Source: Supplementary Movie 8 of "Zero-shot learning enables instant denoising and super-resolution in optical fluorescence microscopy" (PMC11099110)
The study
The authors develop ZS-DeconvNet, a neural network meant to denoise and sharpen fluorescence images, trained on the noisy images themselves without high-quality reference images. They test it on several microscopes and specimens.

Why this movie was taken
It is the test on 3D wide-field imaging of a live, developing C. elegans embryo (strain TV52712; embryos imaged were lima-bean to 2-fold stage), on an agarose pad, under low excitation light. No experimental treatment is described. Cyan: apical junctions (AJM-1::GFP) and epidermal cell membrane (GFP::PLCdPH, dlg-1 promoter), both in one channel. Red: lysosomes in epidermal cells (NUC-1::mCherry, ced-1 promoter). Left panel: raw 3D wide-field; right panel: the same volume after 3D ZS-DeconvNet. Orange lines are the box around the rendered volume. One stack every 30 s, 213 time points, printed clock 0 to 106 min. Scale bar 10 µm. The file has more frames than time points, so some may be pauses or other views (unsure).

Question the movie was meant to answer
How do the labelled membranes, junctions and lysosomes appear and change as the embryo develops, and how do the raw and processed views compare?

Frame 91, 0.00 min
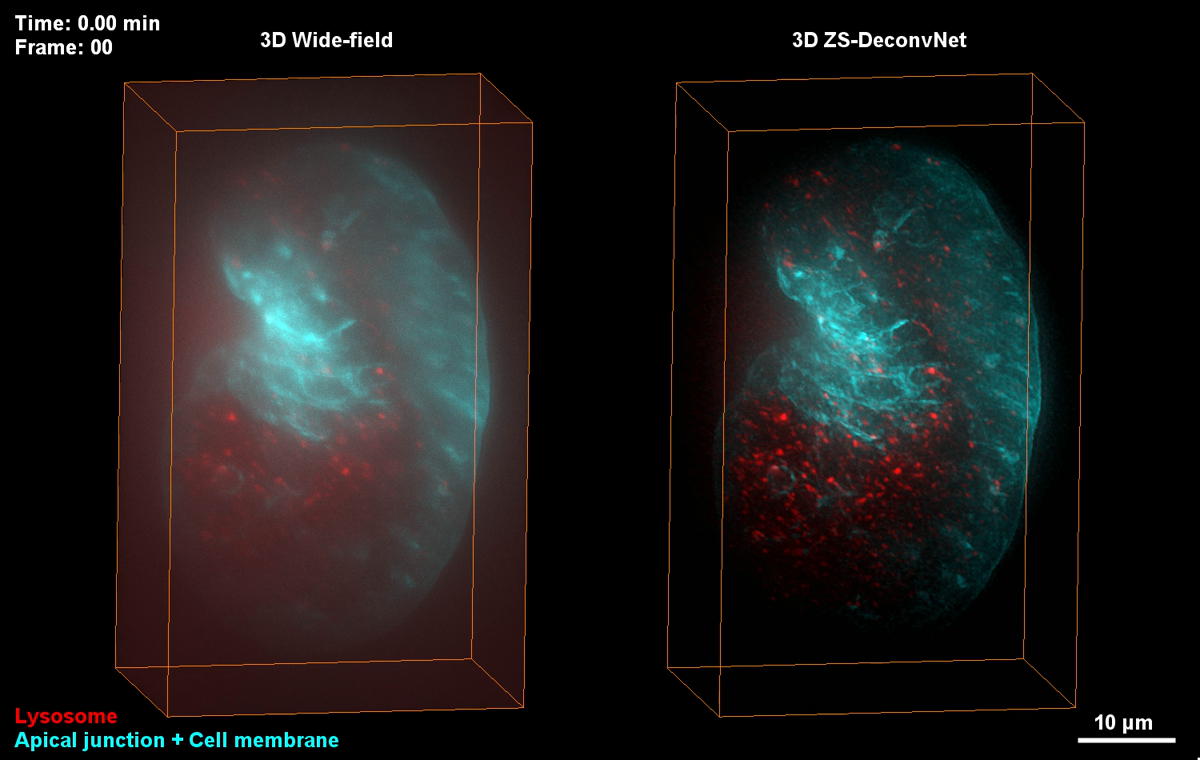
This is a living *C. elegans* embryo in epidermal morphogenesis, when a sheet of epithelial cells encloses the body and then squeezes it into a worm. From other work, ventral epidermal cells migrate to the midline and seal, and actomyosin contraction, mainly in the lateral seam cells, then elongates the embryo. Apical junctions, where AJM-1 sits, hold the sheet together and carry that tension. GFP::PLCδPH binds PI(4,5)P2 and outlines epidermal plasma membranes; sharing a channel with AJM-1, it can be told from junctions only by shape. NUC-1 is a lysosomal DNase, so its mCherry puncta mark the degradative compartments of epidermal cells, which also engulf dying neighbours.

The embryo is bean-shaped, indented on one side, probably ventral, so it is around lima-bean to comma stage and has barely elongated. Membrane signal is strongest in crowded, folded outlines at the indentation, and a fainter sheet covers the opposite, presumably dorsal, curve. Lysosomes are spread through the body but densest in the rounded lobe beside the indentation, possibly the head. Whether ventral closure is complete cannot be judged here. The recording will test whether low light can follow these cells and organelles for 106 minutes; the raw view shows the same large domains, but haze hides many fine outlines and puncta.

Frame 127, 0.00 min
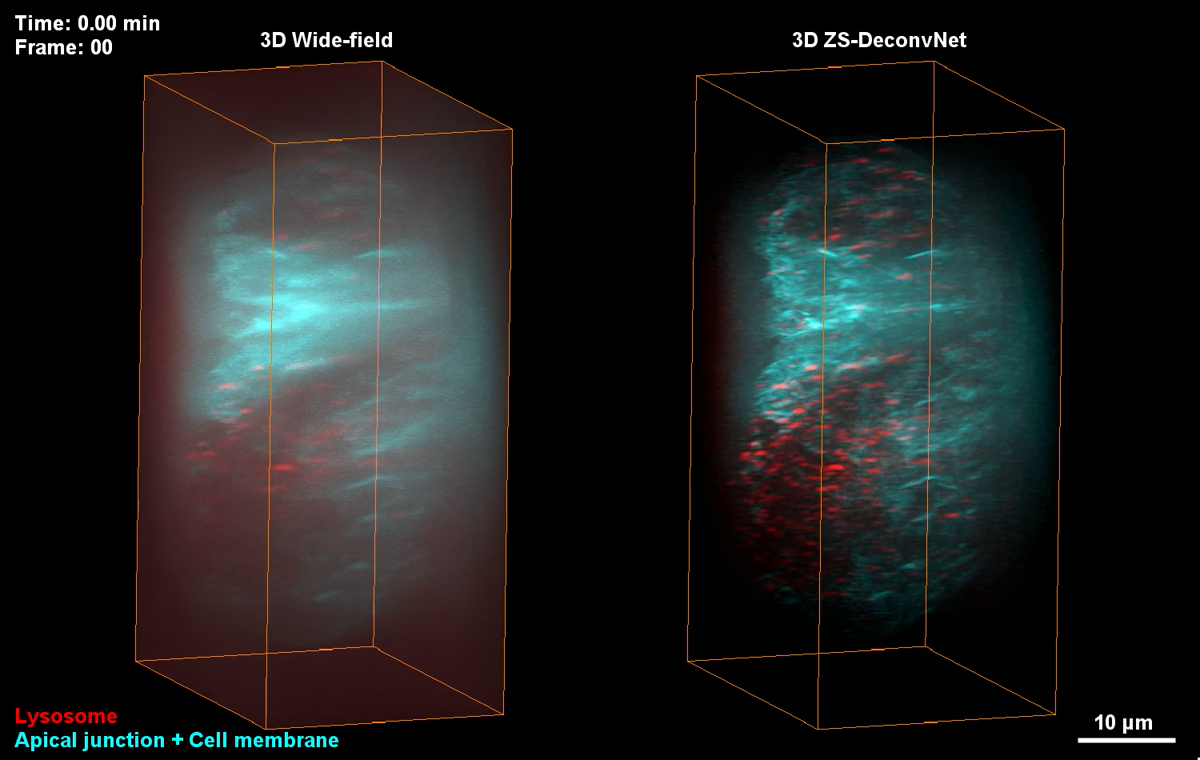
The embryo has not developed between these views: the clock still reads 0.00 min and the same volume is being turned, so the new shapes show its anatomy in depth, not cell movement.

The epidermal membranes and junctions at the indentation form a broad band running through much of the body's thickness, with small rounded outlines along its edge in the intermediate view, probably individual cells bulging at the fold. This fits a crowded epithelium lining the bend, but junctions cannot be separated from membranes well enough to show whether the ventral cells have sealed.

The NUC-1 lysosomes remain concentrated in the neighbouring lobe, where epidermal membrane signal is weak, so the contrast between these regions is not an effect of one viewing angle. Why they cluster there is unclear; local clearance of dying cells or stronger *ced-1* promoter activity are possibilities. Lysosomes look like short rods from this side because resolution is poorer in depth, so they should not be read as tubular.

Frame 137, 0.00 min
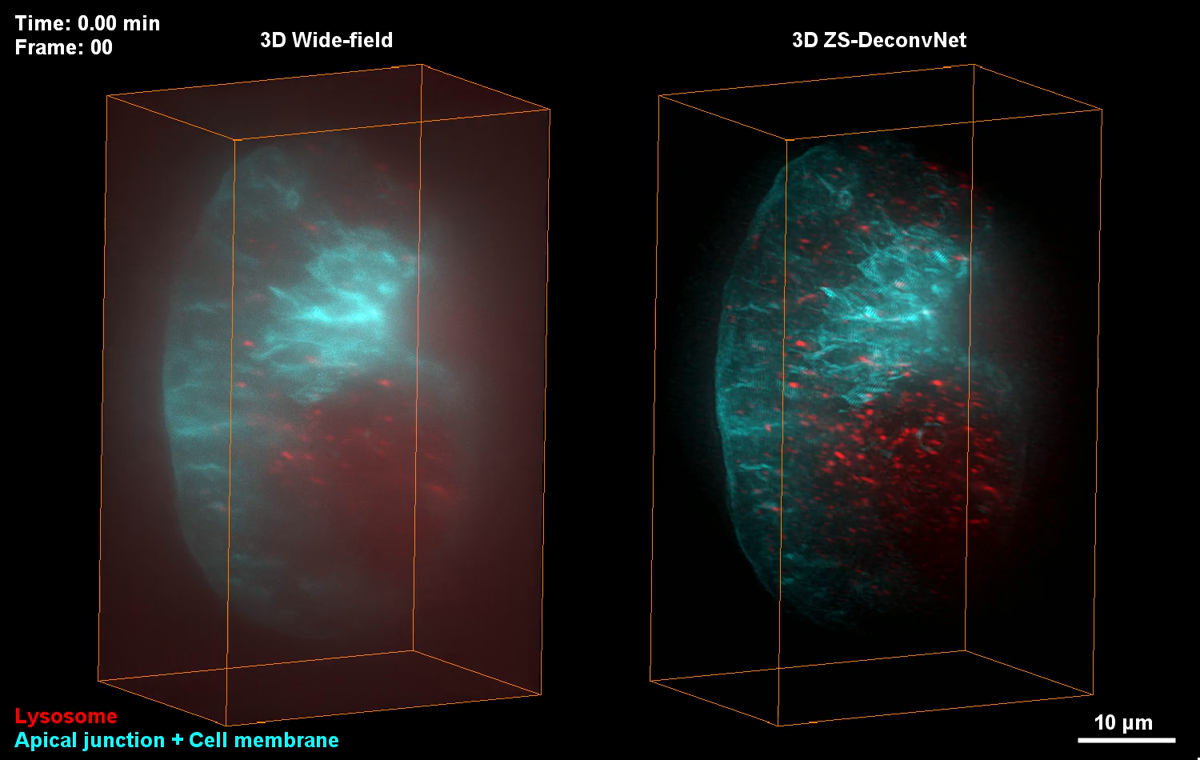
No development happens here: the clock stays at 0.00 min and the volume turns past edge-on until the embryo is seen from its opposite flank, so this adds anatomy only.

The epidermis on the outer, presumably dorsal, curve now shows as a thin continuous layer, with short membrane or junction lines running inward from it at intervals. These are probably borders between neighbouring cells. In other work, dorsal epidermal cells interdigitate into a row of wedge-like cells spanning the midline before elongation, which would give such spacing, but seam-cell borders could too. Strong epidermal signal fills the fold from this flank as well, as expected if both sides of the body carry the same sheet.

NUC-1 lysosomes, rod-like from the side, become compact puncta in this view, which supports the earlier point that their elongation came from poor depth resolution. The lysosome-rich lobe also carries a diffuse NUC-1::mCherry signal, deeper than the surrounding background in both panels. It may be unresolved lysosomes, protein still in the secretory pathway, or out-of-focus light, so not all of it should be counted as lysosomal.

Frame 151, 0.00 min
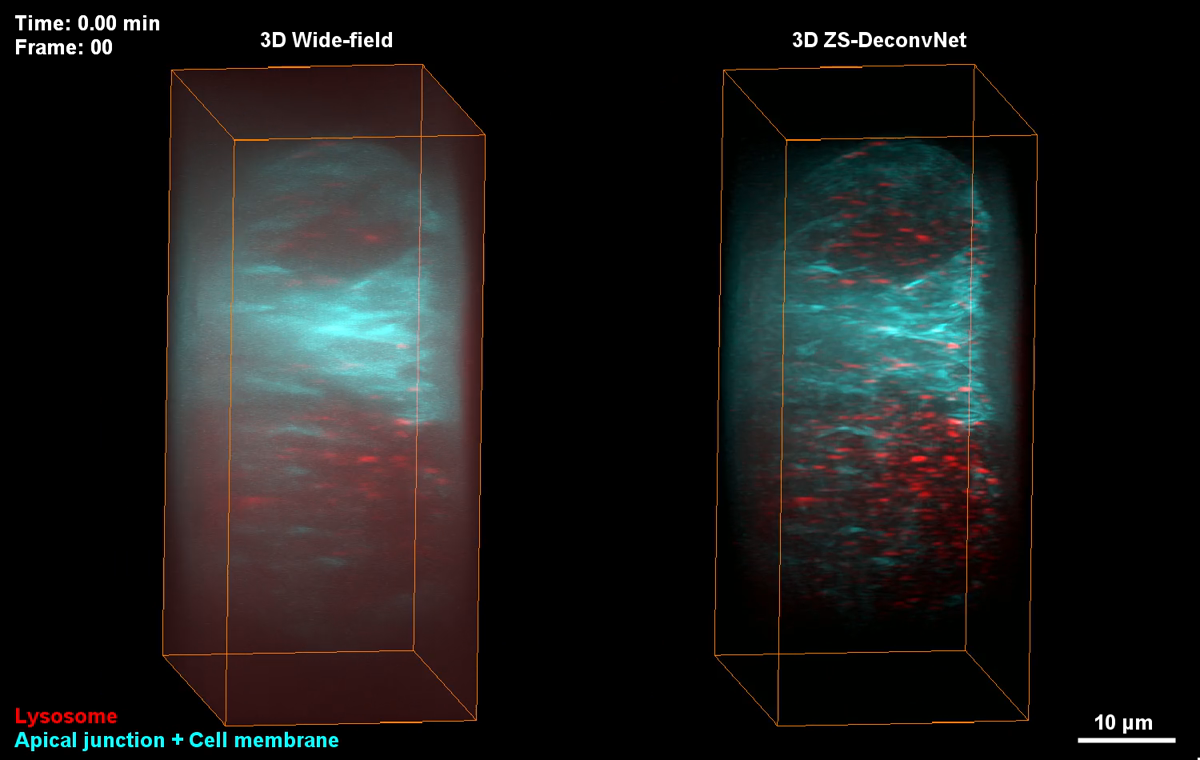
The embryo has not developed: the clock still reads 0.00 min while the volume turns from the opposite flank to an almost edge-on view, so only its anatomy is new.

From the opposite flank, the cleft again separates a smaller lobe from a larger, lysosome-rich one. That size difference fits the larger lobe being the head, still a guess. In other work most embryonic cell deaths fall in the anterior half (PMC2752799), which would also fit a head rich in degradative compartments. Rounded epidermal outlines line both walls of the cleft as the view passes it, so the crowded epithelium probably wraps around the fold. A faint rim also borders the larger lobe. It may be thin epidermis, but out-of-focus light could contribute, so it does not show that the ventral sheet has sealed.

Edge-on, the smaller lobe also holds a cluster of NUC-1 lysosomes inside a membrane-marked rim. Degradative compartments are therefore enriched in the larger lobe but not confined to it, and local cell clearance there cannot be the whole explanation.

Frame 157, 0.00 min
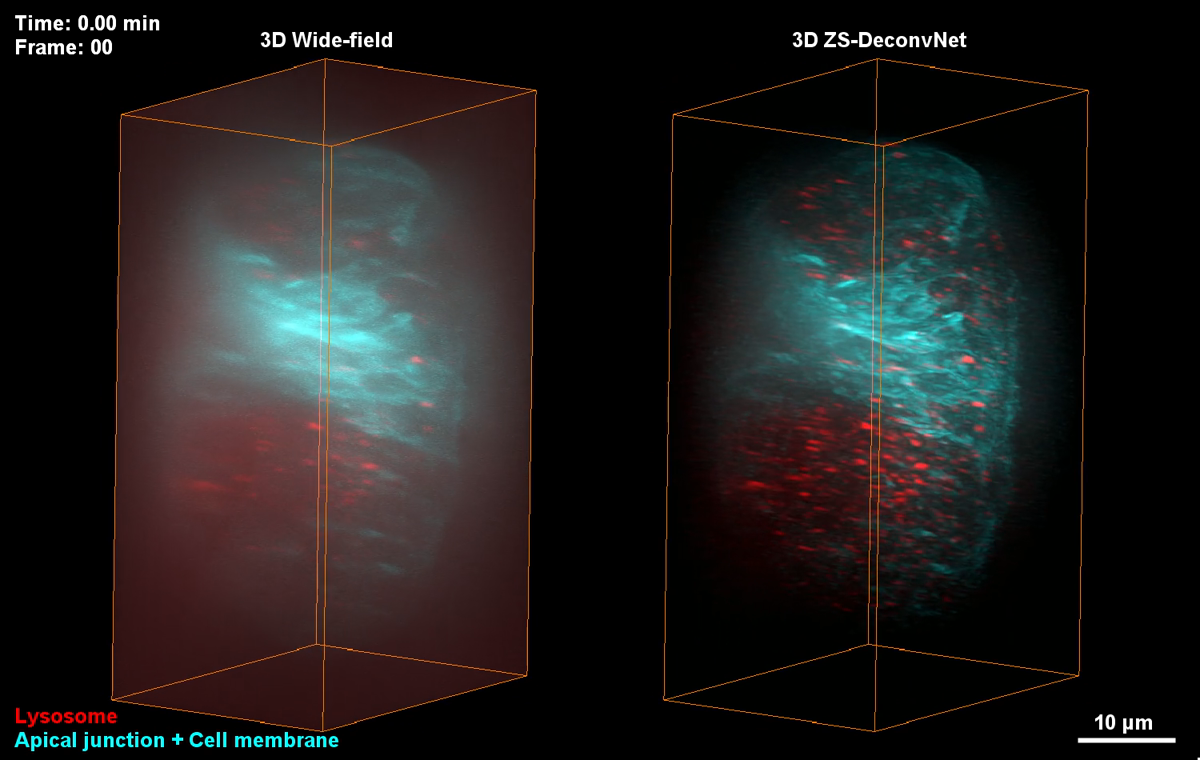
The embryo has not developed: the clock still reads 0.00 min while the volume turns from edge-on to an oblique view, so this adds anatomy only.

The strongly labelled epidermis does not stop at the cleft. Its band of rounded and elongated outlines runs across the flank almost to the thin layer on the outer, presumably dorsal, curve. The earlier picture of a crowded epithelium lining the bend was therefore too narrow, as the band probably includes lateral epidermis, perhaps seam cells.

In the larger lobe, most NUC-1 lysosomes lie on the cleft-facing side, where membrane signal is weak, while short membrane or junction lines lie nearer the outer curve; edge-on, the two overlapped. The *ced-1* promoter is known to act in several engulfing cell types, so some of these lysosomes may belong to non-epidermal cells lacking the *dlg-1*-driven membrane marker. A few bright puncta sit among the band's outlines and are more plausibly epidermal.

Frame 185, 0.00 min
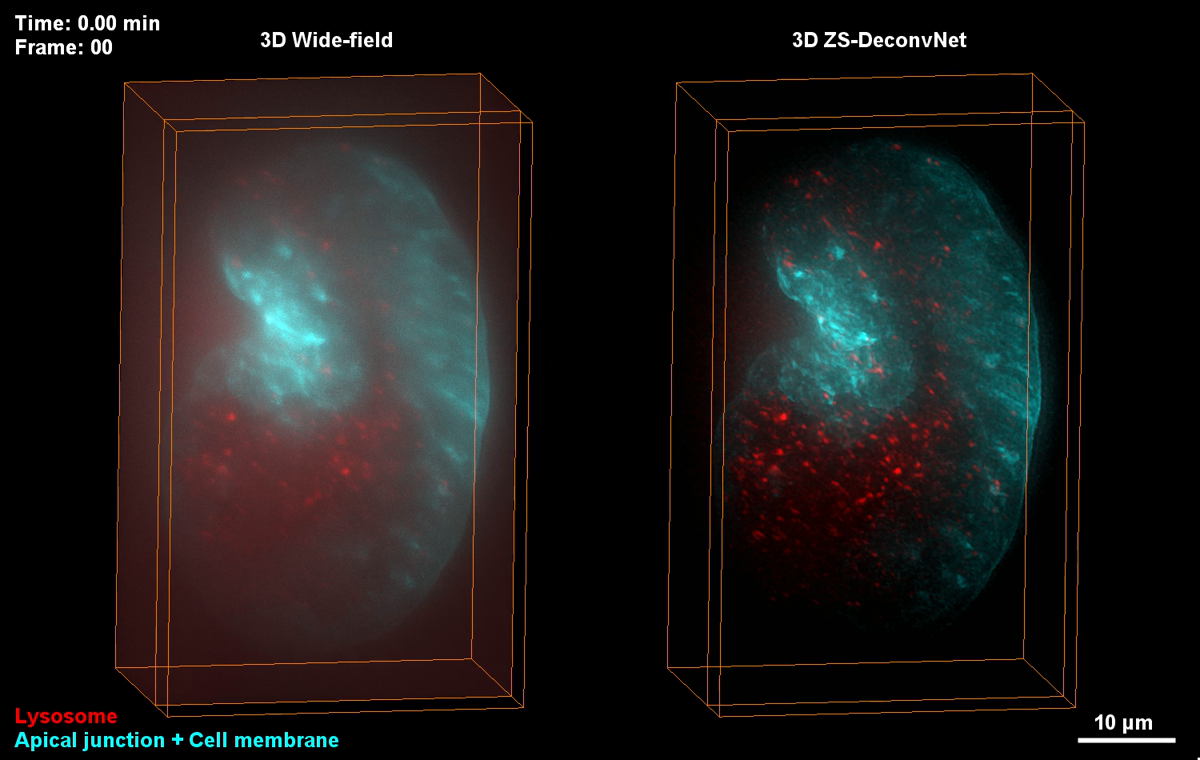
The embryo has not developed: the clock still reads 0.00 min. The volume turns back toward face-on, and a cut plane then appears to strip away the side nearest us, so structures that vanish were superficial rather than lost.

The branching membrane or junction outlines on the flank between the cleft and the outer curve disappear as the cut advances, so they belong to the near-surface epidermis, consistent with lateral cells. A compact, strongly labelled domain remains at the cleft, so the epidermis there reaches deeper into the fold. The spaced lines along the outer curve also persist, as expected if that dorsal layer wraps through the depth.

Many NUC-1 lysosomes in the larger lobe survive the cut with little membrane signal around them, strengthening the case that some belong to internal, non-epidermal cells. A membrane ring about 3 µm wide there, gone after the deeper cut, could be a small rounded cell or a phagosome holding a dying cell; one time point cannot distinguish these.

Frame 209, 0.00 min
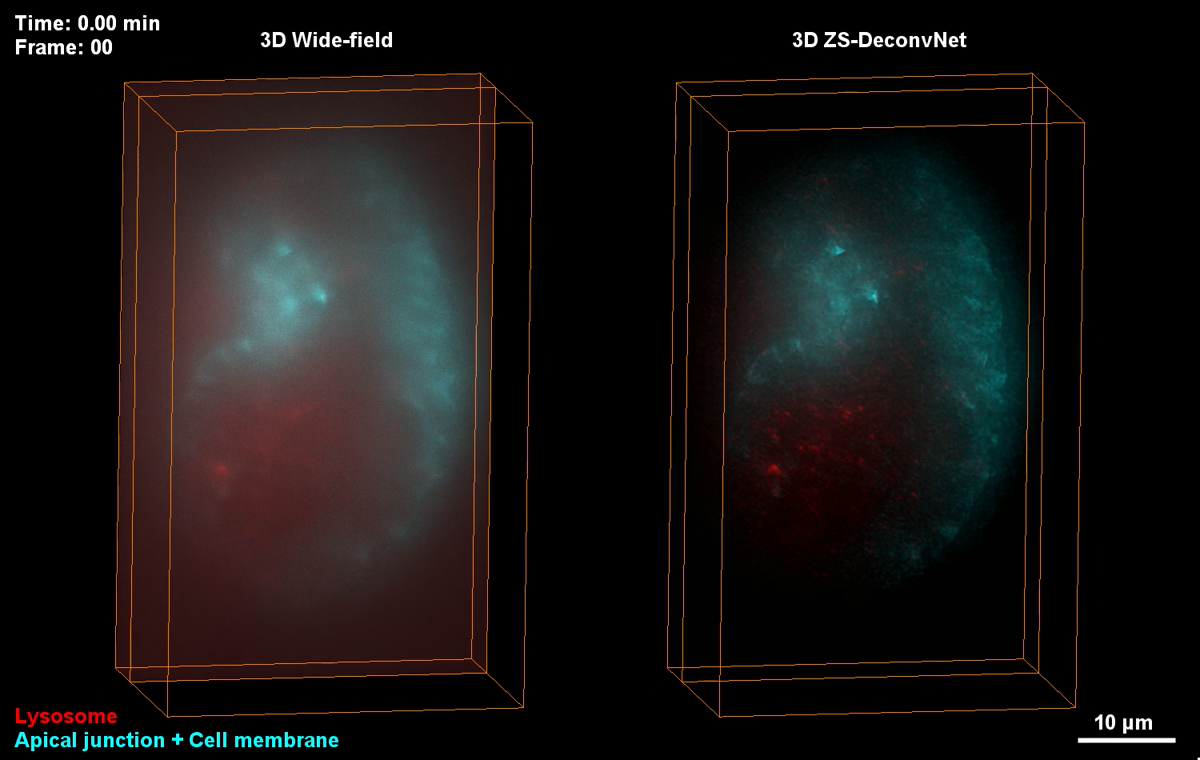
The embryo has not developed: the clock still reads 0.00 min, and the cut goes deeper until only the side far from us remains.

The rounded, membrane-marked sheet overlapping the larger lobe at the cleft vanishes early, so it is near-surface epidermis. The cleft's strong domain then fades to haze with two compact bright spots, either junction-rich sites or marker aggregates. A thin beaded line remains along the larger lobe's cleft wall, probably an epithelial margin.

The outer, presumably dorsal, layer persists, but its edge draws inward as the body curves away and its spaced lines blur into mottling. I earlier said those lines wrap through the depth; only the layer clearly does.

Most NUC-1 lysosomes disappear progressively, so they are spread through the lobe's near and middle depths rather than confined to a surface sheet. That favours some being internal, although blurring at depth could hide far-side puncta. One bright punctum remains beside a faint membrane-marked patch, possibly an engulfed cell.

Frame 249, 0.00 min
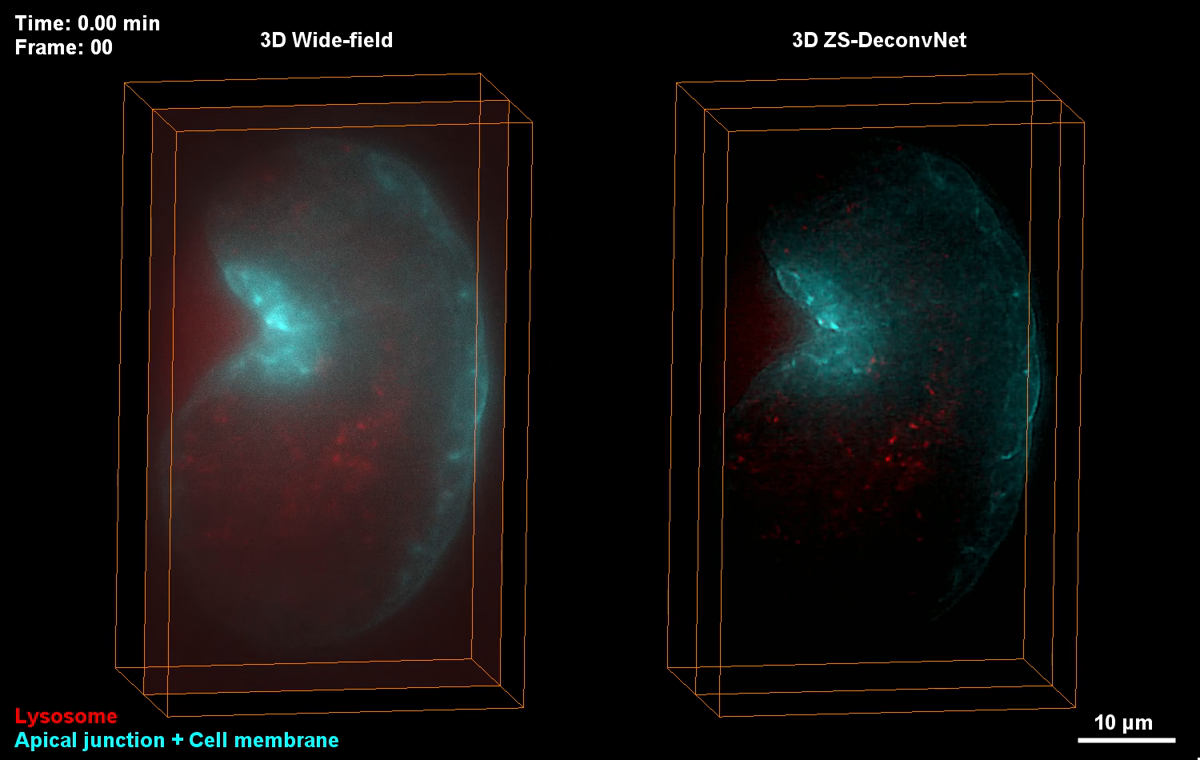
The embryo has not developed: the clock still reads 0.00 min. The cut reaches the far side, where only haze remains, then retreats and restores the tissue to about mid-depth.

At mid-depth the epidermis lines both walls of the cleft as a V, strongest at its apex, with an elongated outline along the smaller lobe's wall that is probably one cell or a fold. The two bright spots deeper in return among several short spots and lines, then give way before this plane. They are therefore local, more like junction segments than a continuous seam, though marker aggregates remain possible.

The outer layer thins to a narrow sheet with beads at intervals, so I was too cautious about its spaced borders: they reach at least mid-depth.

NUC-1 lysosomes reappear brightly inside the larger lobe, away from both epidermal layers, further supporting internal cells. Diffuse NUC-1::mCherry signal also fills the cleft outside the body, in both panels; it may be secreted protein or out-of-focus light.

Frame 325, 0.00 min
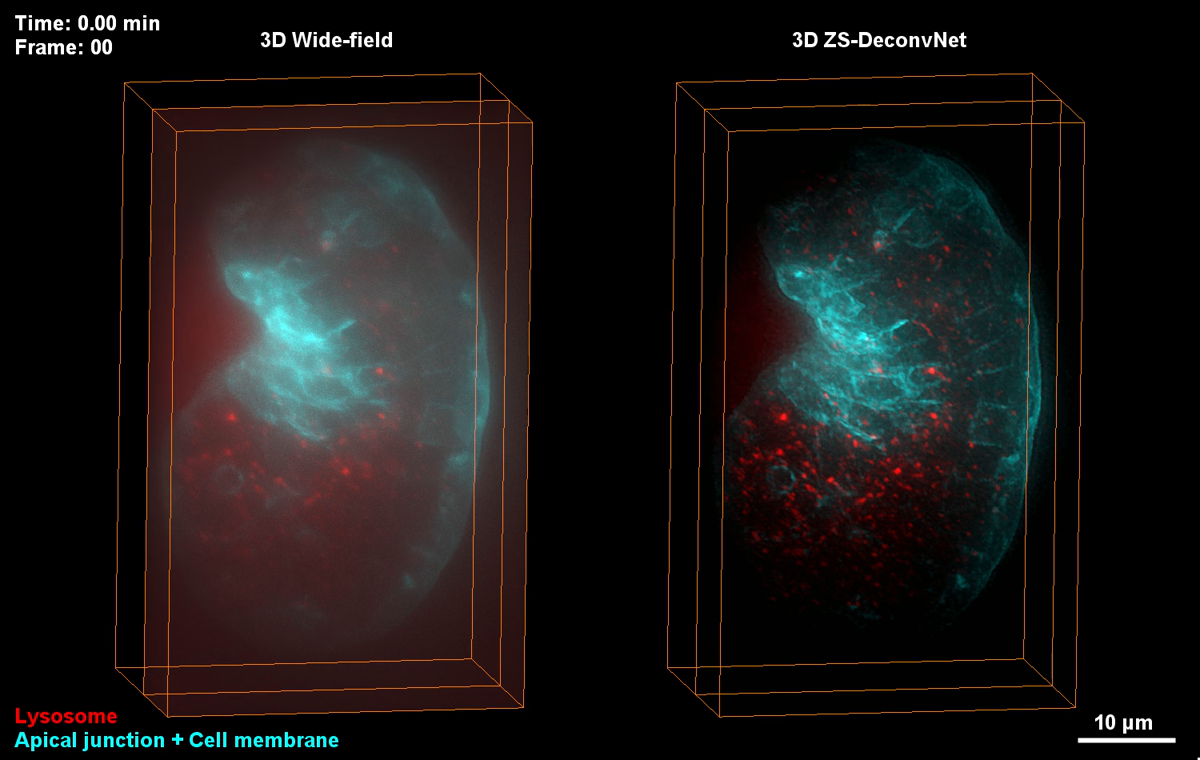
The embryo has not developed: the clock still reads 0.00 min. The view passes through shallower planes to haze at the near surface, then rebuilds the near half, separating cell layers that overlapped before.

The epidermis at the cleft resolves into a row of closed polygonal cells, roughly 4-5 µm across, sharing borders. The crowded band I described is therefore partly several ordinary epithelial layers superimposed. Nearer the surface, lateral cells form a branching network, and arrows added by the authors mark evenly spaced, box-like outlines near the outer curve. These are probably dorsal or dorsolateral epidermal cells. In other work, dorsal cells later fuse into the hyp7 syncytium, so these borders are worth following, but no fusion is visible here.

The small membrane ring in the larger lobe shares a plane with the polygonal cells and is absent nearer the surface, so it lies beneath it; cell or phagosome remains open. Few NUC-1 lysosomes lie in the shallowest planes, while many return with depth.

